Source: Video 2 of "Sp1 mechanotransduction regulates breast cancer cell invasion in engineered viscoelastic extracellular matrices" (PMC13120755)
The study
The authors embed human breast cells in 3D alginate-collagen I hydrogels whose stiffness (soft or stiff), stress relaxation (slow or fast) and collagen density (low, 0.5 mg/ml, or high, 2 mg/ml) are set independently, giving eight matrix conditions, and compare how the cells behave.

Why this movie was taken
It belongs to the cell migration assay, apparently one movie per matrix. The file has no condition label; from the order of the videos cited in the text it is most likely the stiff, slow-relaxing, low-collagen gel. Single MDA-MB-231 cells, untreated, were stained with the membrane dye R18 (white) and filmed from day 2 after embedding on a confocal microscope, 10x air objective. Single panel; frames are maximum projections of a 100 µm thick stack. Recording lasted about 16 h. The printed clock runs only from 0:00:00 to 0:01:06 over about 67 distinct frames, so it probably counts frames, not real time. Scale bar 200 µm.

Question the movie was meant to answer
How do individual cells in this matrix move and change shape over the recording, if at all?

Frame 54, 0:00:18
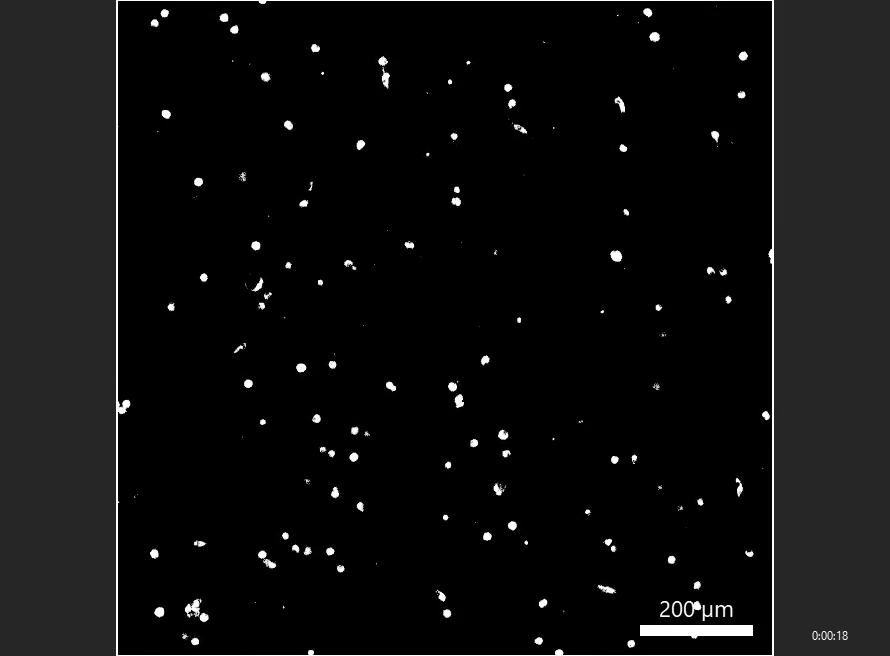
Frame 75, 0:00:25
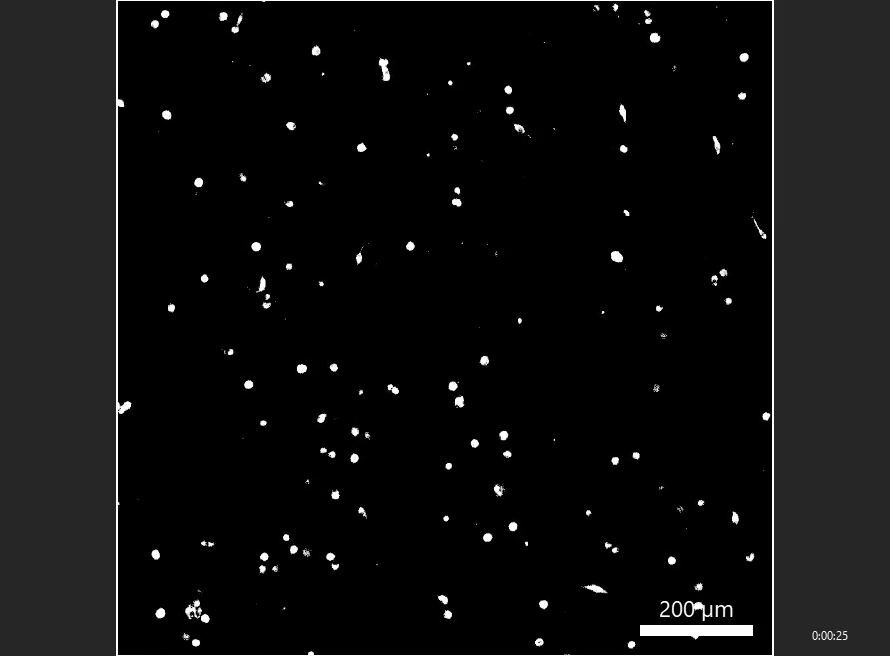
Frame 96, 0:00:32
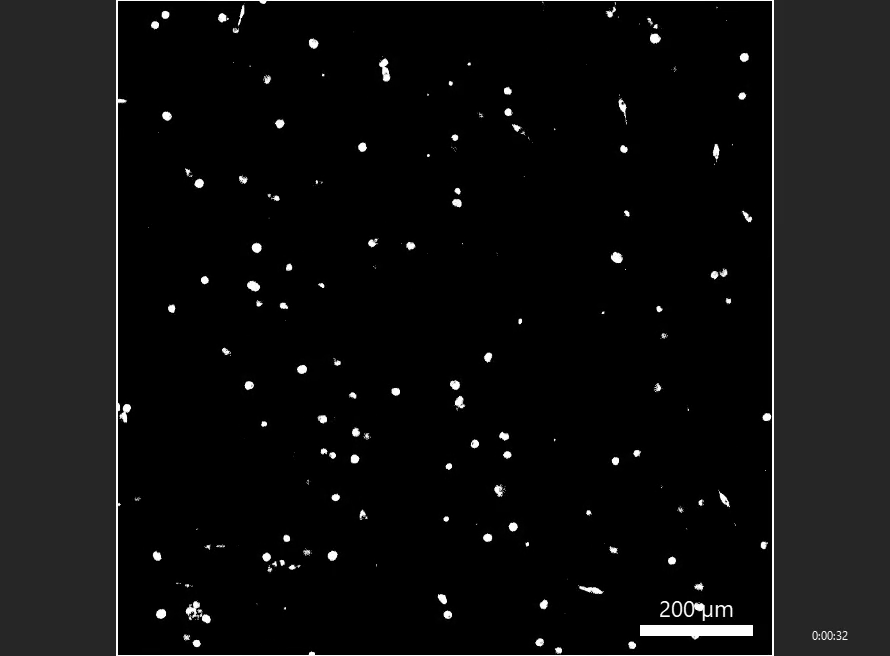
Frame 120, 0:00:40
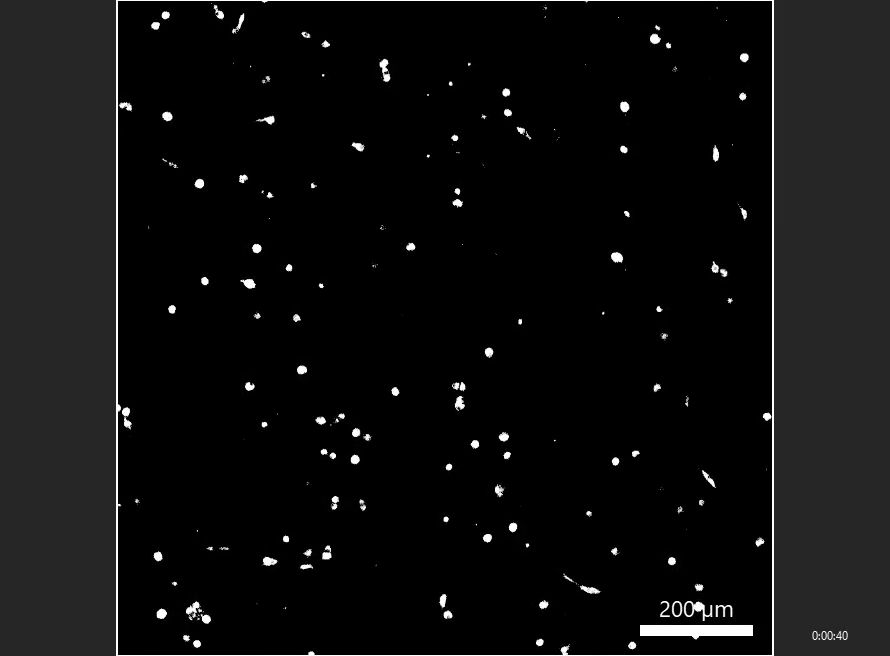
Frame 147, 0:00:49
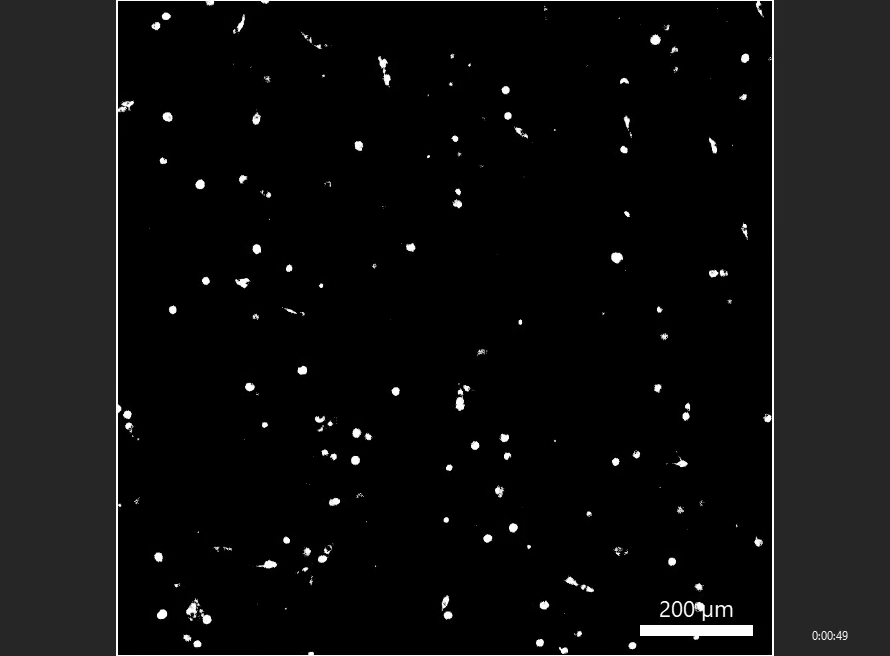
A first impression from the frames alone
A travelling cell merges in outline with a stationary round cell, and a body then emerges on the opposite side. Seen: at frames 62-75 a small cell below a still round cell moves up to it. By frames 91-107 only one round outline remains. At frames 113-119 a tapered, then ring-like body appears above the round cell. Note 6 read round cells becoming close pairs as probable divisions, but if this is one of those pairs, two bodies were there before the single one. The dullest explanation is that the small cell passed over or under the round one in the 100 µm projection. Inference: it could also have slid along the round cell's surface, using a gap already opened in the gel, or been briefly engulfed and released. If the small cell was lost and the round cell then divided, Note 6 survives. MDA-MB-231 cells have little E-cadherin and are not known for efficient entosis, so true internalisation would be unexpected.

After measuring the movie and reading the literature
One cancer cell seems to cross another
In one event, a small breast cancer cell moved up to a nearly still round cell, shared one outline with it for about two hours, and a second body then appeared on the far side; the simplest reading is that the small cell crossed over, under or along the round one, but the flattened images cannot show whether they touched.

What cannot be settled comes first. Depth, nuclear number and cell identity would each decide this case, and none can be tested: the frames are saturated maximum projections of 100 µm, and no tool calls remain to view the unviewed hits from my own search.

What is seen is one event. Up to frame 78 a round cell and a smaller body are separate, in 17 of 17 distinct frames from frame 30. The small body closes from 20.7 to 8.9 px, from below right. From 81 to 105 they share one outline, near-round in only three distinct frames, 90-96. A bud shows on the upper side at 99, and by 114 the round cell stands alone at its old size with a tapered body above it, ring-like at 117. The bearing changes by about 160 degrees. The hand-in is right on this sequence but gives the single round outline too long a life.

The simplest reading is that the small cell crossed the round one. There are two bodies before and two after, and the side changes steadily. A rough estimate gives 2.7 chance crossings in such a movie, 0.7 at a similar depth, so one needs no special mechanism.

Three measurements go against this. The merged outline, 76-79 px, is larger than a mover of its earlier size would leave in either overlap model (57-71 px); the mover must have spread. The emergent body is dimmer than the mover, first smaller and later larger. And the bud's asymmetry does not exclude division: a likely division at (622,110) in the same movie also produced unequal bodies. What still speaks against division is that enlargement began while the mover was visible as a tail and that the mover would have had to vanish at that moment. I put crossing at about 75%, division at about 17%, engulfment at about 5%.

Sliding contact is possible, since the body then stayed beside the round cell for 16 distinct frames, but it is untested. Engulfment has no direct support, and this line is described as E-cadherin-deficient and entotic once E-cadherin is restored.

No repeat is confirmed in Videos 1, 3, 4 or 6, but hits in 1, 4 and 6 were not viewed, so neither recurrence nor absence is shown. The source paper, in Fig. 3, the supplement text and the passages read, reports centroid motion only. The nearest paper opened, PMC5161303, describes walk-past on 2D stripes and cites it for MDA-MB-231. What remains is one correctly seen, ordinary event, and a caution that projected tracks can confuse crossings with divisions.

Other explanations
1. Mover lost and round cell divided: about 17%. For: the 76-79 px disc resembles the 78-90 px disc of the likely division at (622,110); the outline is too large for simple overlap; the emergent body is dimmer than the mover. My earlier argument that a small dim bud speaks against division fails: that likely division also gave unequal bodies (26-39 px, mean 198-217, against 45-56 px, mean 218-230). Against: enlargement starts while the mover is still a visible tail (84-87), the mover would have to vanish just then, and separation is somewhat slower (bud at 99, clear at 114, against 120-129). The comparison is n = 1 and that division is itself read without a nuclear marker.
2. Brief engulfment and release: about 5%. For: 76-79 px is near a volume-conserving union (about 73 px, hand calculation). Against: near-round for only 3 distinct frames; steady transit; a review reports that E-cadherin-deficient MDA-MB-231 form cell-in-cell structures once E-cadherin is expressed (PMC10907354). That is a prior, not a test here.
3. Identity swap (round cell left, mover stayed): about 2%. Against: size and brightness of the body that stays match the original round cell.
4. Drift, codec or splice artefact: under 1%. Frame changes are regular, local drift about 1 px; 17 of 19 nearby reference cells stay within 3.5 px over the whole movie.

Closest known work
PMC5161303 (opened, passages), the nearest paper opened: a model of cell collisions on micropatterned stripes with reversal, sticking, walk-past and chaining. It states that its ref. 22 found walk-past in MDA-MB-231 and that more E-cadherin lowers it. Same: same cell line in ref. 22, passing a partner. Differs: 2D stripes and proven contact; here 3D, a nearly still partner, contact unproven.
PMC4850354 (that ref. 22): could not be opened; known only through PMC5161303.
PMC10907354 (opened, passages): entosis review, with release of 12-18% of internalised cells in MCF7 and MCF10A. Differs: no engulfment shown here.
PMC5505699 (opened, keyword search returned only a reference list): not usable as a comparison.
PMC6342997 and PMC13639091 (not opened, abstract openings only): cancer cells migrating on fibroblast protrusions; cells moving around neighbours in collagen spheroid invasion.
Left as new: only a single possible 3D crossing of a nearly still neighbour in this gel.

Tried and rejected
Displacement of the round cell as a sign of contact: it shifts up to about 3 px at 78-90 and about 8 px after 117, but it wandered about 6 px before contact, and the merged fit is pulled toward the mover. Brightness as a depth cue: saturated, so not used. Asymmetry of the emergent bud as evidence against division: dropped, since the likely division in the same movie is also asymmetric. Absence in the other movies: dropped, since several detector hits were not viewed.

